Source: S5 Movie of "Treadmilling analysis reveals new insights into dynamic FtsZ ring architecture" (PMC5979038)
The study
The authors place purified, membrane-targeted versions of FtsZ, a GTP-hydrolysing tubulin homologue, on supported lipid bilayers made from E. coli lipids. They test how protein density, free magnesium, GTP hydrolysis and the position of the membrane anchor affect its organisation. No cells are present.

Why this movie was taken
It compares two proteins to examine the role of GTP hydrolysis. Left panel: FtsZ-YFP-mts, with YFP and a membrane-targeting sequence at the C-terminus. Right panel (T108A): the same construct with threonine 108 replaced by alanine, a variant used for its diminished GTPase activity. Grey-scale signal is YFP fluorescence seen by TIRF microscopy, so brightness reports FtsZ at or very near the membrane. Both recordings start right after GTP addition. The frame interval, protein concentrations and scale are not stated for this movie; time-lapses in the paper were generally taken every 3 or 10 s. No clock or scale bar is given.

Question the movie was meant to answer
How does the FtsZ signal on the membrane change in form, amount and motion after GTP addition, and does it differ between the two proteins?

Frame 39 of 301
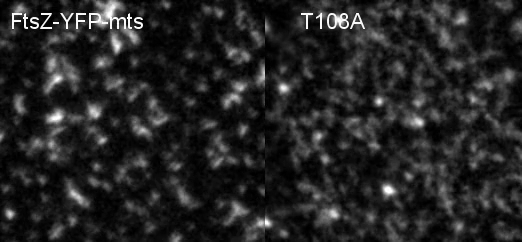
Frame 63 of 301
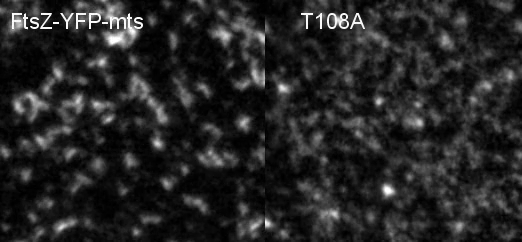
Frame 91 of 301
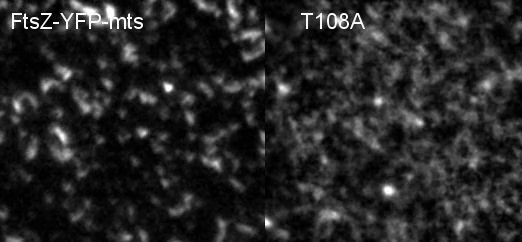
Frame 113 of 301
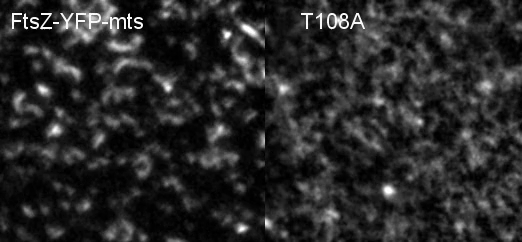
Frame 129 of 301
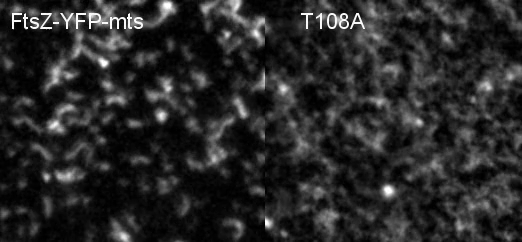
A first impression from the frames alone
One membrane site is reoccupied by bright polymer through almost the whole movie, although each shape there is lost within a few to about ten frames. Bright polymer recurs at nearly the same place from about frame 35 to the end: clumps at 39-69, an arch at 78, cups at 112-121, compact patches at 142-154 and 189, a hook and arch at 198-205, a fork at 258, a ring and cup at 266-275, a compact patch at 283 and parallel limbs at 292. The panel as a whole loses half of its frame-to-frame similarity in about four frames. The notes describe persistent sites over tens of frames, but this one appears to keep its position for over 250. Inference: a local seed, stuck oligomer, lipid defect or bundle remnant may keep nucleating or capturing filaments, giving the position a memory that individual polymers lack. A local illumination maximum, or the label drawing the eye, could also contribute.

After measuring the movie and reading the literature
Membrane spots stay bright while FtsZ shapes change
Purified FtsZ polymers on a flat membrane change shape within a few frames, yet many of the spots that are bright just after GTP is added stay brighter than their surroundings for hundreds of frames, most simply because some protein stays at those spots, and tests did not show that they seed new polymer.

Tests against a seeding role come first. If the spots captured or nucleated polymer, they should be more changeable than other places of the same brightness. They are not: 8 of 25 early sites exceed the matched median in this movie, 10 of 25 in S2 and 3 of 25 in S1. Nor does the centre of a site brighten ahead of its surroundings more than at matched positions. Washout, a lipid dye and pre-GTP frames, which the claim also needs, do not exist here.

The observation itself stands. The spot under the label is in the brightest fifth of the panel in 95% of frames; randomly displaced 20-frame blocks reach at most 55% anywhere, 40-frame blocks 70%. Shapes there are forgotten within about 8-15 frames, and crops show forks, hooks, cups and bars. But the spot is occupied from the start and almost never empties, so it is held rather than revisited.

It is also not special. Panel similarity falls to 0.42 by lag 8 and then lingers, still 0.135 at lag 250; removing the spot changes nothing. Of the 25 brightest sites in frames 1-20, 18 are in the top quarter of occupancy in frames 101-301, where chance gives about 6; 7 are not. T108A, which turns over little, gives 22 of 25, so this is no wild-type property. S2 gives 19 of 25. S1 gives 23 of 25 early, then 6 of 25, which is chance, once rings have formed. In these movies, then, the memory is long but not shown to outlast ring formation.

The simplest cause is protein that stays put. The first three frames after GTP already predict the last hundred (r 0.31, null maximum 0.12), and what persists is chiefly the floor: 21 of 25 early sites are in the top quarter for floor, 7 of 25 for fluctuation. Plain illumination gain does not fit, since relative fluctuation at the site is much lower than elsewhere. The named spot is not wholly passive: it fluctuates by 20% and brightens about twofold rather than bleaching. Whether the cause is an oligomer, a lipid patch or templating by older polymer is untested.

The source paper, the nearest known work, already attributes growth in this movie to nucleation points that are presumably small attached filaments. Its opened figures do not measure how long such points last. What is left as new is the count and duration of persistent spots, a modest and probably ordinary property of the assay. The frame interval is not stated, so no durations in seconds are given.

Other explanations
1. Active sites that capture or nucleate polymer, about 15%. For: early pattern correlates weakly with later temporal SD (S5 0.147, null max 0.114; S2 0.236, null max 0.067); the named site is highly dynamic. Against: brightness-matched counts, no core lead, and reversed sign in S1 (-0.089).
2. Network memory: older polymer templates the next with no fixed feature, about 10-15%. For: slow decay with lag and loss during ring formation in S1. Against: nothing direct; not excluded.
3. Uneven illumination or optical gain, below 5%. Coefficient of variation 0.31 at the site against field median 0.81; log slopes against mean 1.25 (p10) and 0.60 (p99), where gain predicts equal slopes. Excess survives three flat-field scales. No shared pattern between panels at zero shift (r 0.013), though crops may differ. No dye layer to settle it.
4. Chance or the label drawing the eye: excluded by label masking and nulls. Masked label ends at row 31, site at row 42.

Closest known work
PMC5979038 (source, opened): nearest. Same movie, and nucleation points as small attached filaments. Left as new: the number, duration and loss of persistent spots, and the finding that they are not shown to be more dynamic than equally bright places.
PMC6917738 (opened by passages): frame autocorrelation of FtsZ/FtsA networks decays quickly, about 4-fold slower with ZapA. Same measure; fitted as a mono-exponential decay, with no residual plateau or fixed sites in the passages read.
PMC10709145 (opened by passages): rings persist 5-6 min while monomers last about 7 s; persistence of rings, not of positions.
PMC7320174 (opened by passages): same construct; static structures or isolated patches in variants; no site memory found.
PMC6016244 (opened by passages): ZipA-anchored rings; nothing on fixed sites in the passages found.

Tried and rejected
Outward growth from sites: apparent lead over random positions (0.09 +/- 0.03 versus -0.01) vanished against brightness-matched non-sites (0.117). Extra dynamics at early sites: not above brightness-matched pixels. Uniqueness of the site: rejected. Permanence through ring formation: fails in S1 (6 of 25, chance; early-late r -0.008 from frames 1-2, 0.018 from frames 11-40). Wild-type specificity: fails, T108A 22 of 25. Optical gain: rejected. Shared panel pattern and field overlap: none found. Six literature searches returned no direct report of reused sites.

